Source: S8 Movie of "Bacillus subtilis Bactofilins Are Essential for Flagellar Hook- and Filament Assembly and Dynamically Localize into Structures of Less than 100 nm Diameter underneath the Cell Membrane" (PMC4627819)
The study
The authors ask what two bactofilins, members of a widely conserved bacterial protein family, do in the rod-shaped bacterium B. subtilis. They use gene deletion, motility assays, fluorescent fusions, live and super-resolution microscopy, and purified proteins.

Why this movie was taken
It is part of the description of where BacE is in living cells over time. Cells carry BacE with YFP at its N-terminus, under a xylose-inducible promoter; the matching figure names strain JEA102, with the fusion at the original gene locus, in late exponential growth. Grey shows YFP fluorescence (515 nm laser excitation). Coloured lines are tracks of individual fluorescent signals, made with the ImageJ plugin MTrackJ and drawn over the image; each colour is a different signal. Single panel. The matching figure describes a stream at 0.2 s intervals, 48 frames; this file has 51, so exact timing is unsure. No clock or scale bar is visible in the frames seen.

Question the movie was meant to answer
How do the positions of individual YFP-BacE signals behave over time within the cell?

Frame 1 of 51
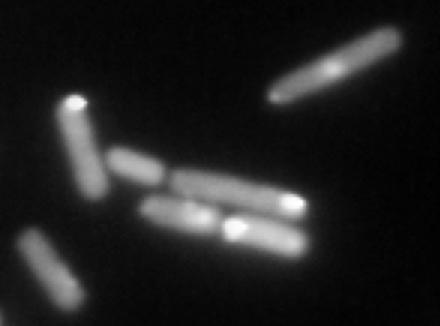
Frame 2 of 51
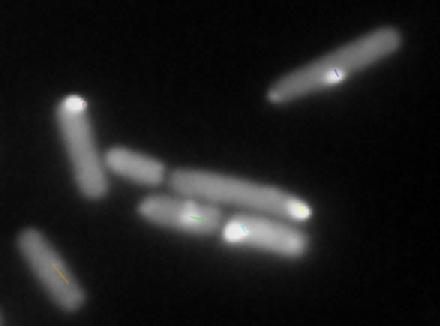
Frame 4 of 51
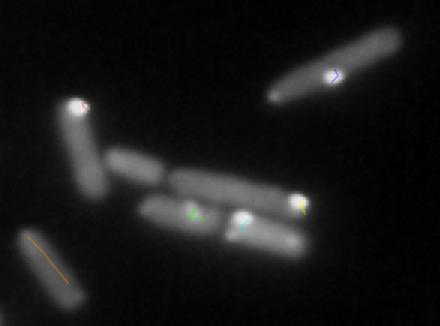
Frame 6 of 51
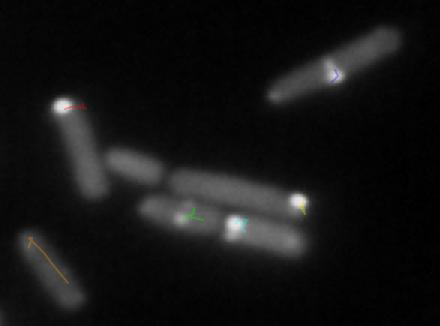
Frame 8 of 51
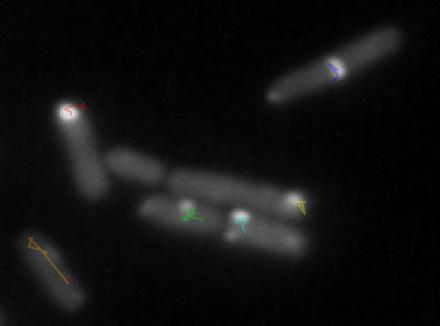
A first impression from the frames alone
The travelling BacE cluster ends where a faint polar signal already existed. A faint brightening is visible at this cell's far pole in frames 1-12, while the bright cluster is still at the opposite end. In frames 41-51 the cluster lingers at almost the same place. My earlier notes read this as simple arrival. Two other readings are open: the mobile cluster was captured at an existing polar BacE site, or it faded or left focus and a resident polar signal was taken for it. Capture would mean BacE assemblies can seed or mark a pole that holds later arrivals. Misidentification would shorten the longest journey in the movie.

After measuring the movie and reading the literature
Faint polar spot faded before the cluster arrived
In one cell a weak BacE spot sits at the far end early in the movie but is no longer visible about 27 frames before the bright BacE cluster travels there, so this single event looks like an ordinary visit to the pole and gives no evidence that a waiting spot caught the cluster or was mistaken for it.

Against the firm version first: the test that would settle capture, intensities adding on arrival, cannot be done here. An early-type spot would add only 4-5 counts to an arriving focus that itself varies from 22 to 29. Bleached protein is invisible. And this is one event in one cell.

BacE, a bactofilin, forms membrane foci in B. subtilis that move within seconds. The first reader saw a faint signal at a cell's far pole, then saw the bright cluster finish nearby, and asked whether it was captured there or confused with a resident.

The early spot is real. In frames 7-12 the polar core is 15-24% brighter than mid-cell, and a capsule model of the cell needs a spot of up to 0.28 of body signal.

It does not stay visible. The fit drops from 0.21 (frames 11-13) to 0.07 (14-19), 0.03 (20-25) and below zero (26-40); the ratio falls to about 1 by frame 14 and mostly below it later. Spots of 0.2 injected into frames 14-25 read 0.23-0.27, so one of the earlier brightness would have shown. After frame 25 the same injection reads only 0.07-0.15, and remnants could be missed. The small residuals in frames 14-25 also mean the loss may be gradual in part.

The traveller is followed frame by frame along the lower edge from frame 35 to the pole at frames 41-42. It stops about 5-6 px inside the early spot and shifts several pixels by frame 51. Drift is under 1 px. Misidentification at the pole is therefore very unlikely. Its weakest moment is frame 27, when amplitude falls to 8 before returning at the same place in frame 28.

Of five other movies opened, none shows a mover joining a resident polar focus. S4 and S5 show polar dwelling and, in S5, a polar focus that fades and returns. S6 and S7 show one lateral focus, apparently in the same cell, and S2 is BacF; they do not test the point.

The paper, the nearest known work, already has the parts: weak extra foci (Fig 4A), a cell with septal foci and a weak polar one (Fig 5A), frequent movement to and from the pole and short arrests. Fig 6C is this very track, with the early spot unremarked.

Seen: a weak polar focus, its loss from view, a later polar visit. Untested: the cause of the loss and of the dwell. Capture and misidentification are not supported. Low interest.

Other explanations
1. Capture at a resident but bleached or very dim BacE assembly: about 10%. For: same pole, dwell of about 10 frames. Against: no visible resident in frames 20-40, drop in about one frame, offset and wandering. The deciding test, intensities adding on arrival, was uninformative: an expected 4-5 counts against an arrival amplitude that scatters between 22 and 29.
2. Misidentification, traveller lost and a resident tracked: below 5%. Against: intermediate positions in every frame 35-42, and a late focus far brighter relative to the body than the early spot (0.80 against 0.28).
3. Identity swap at frame 27, when the amplitude falls to 8 for one frame: about 5%. Against: back at the same place in frame 28 with 33. This would be near the septum and not at the pole.
4. Early brightness is only cell-end geometry: about 5%. Against: it peaks in frames 7-13 and is lost with the cell not moving.
5. Drift or display scaling: unlikely. Drift under 1 px; ratios are within one cell. Black level clips to 0 from about frame 26, which may distort the dim cell edge and the late capsule baseline.

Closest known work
PMC4627819 (source, opened): nearest. Same strain and movie; reports weak extra foci and pole visits. Left as new: only that in one cell a weak polar spot was visible before the bright cluster came to that pole, and had faded first.
PMC9103452 (opened at passages): restates BacE as mobile and few per cell.
PMC13649987 (opened at passages): bactofilin-dependent BacR membrane foci, largely static over 16 s; another protein, no BacE polar capture in the passages read.
PMC5703909 (abstract only): Myxococcus BacNOP as elongated subpolar scaffolds.
PMC4123723, PMC3636022 (abstracts only): aggregates reach E. coli poles through nucleoid occlusion, a passive route to polar dwelling.

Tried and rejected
Free-width Gaussian fits at the pole: width hit its bound. Template filter: partly circular, replaced by a fixed-site capsule fit with injected spots. That fit's baseline goes negative after frame 25, so it is weak there. Intensity addition on arrival: uninformative. S5 pole/body ratios: right pole 1.7-3.8, left pole about 1.2-2.9; fluctuating foci, no clear capture, and late left-pole values may include light from the neighbour. My first draft called the traveller's fading smooth and left frames 27-28 unfitted; fitting them showed the dip in frame 27.

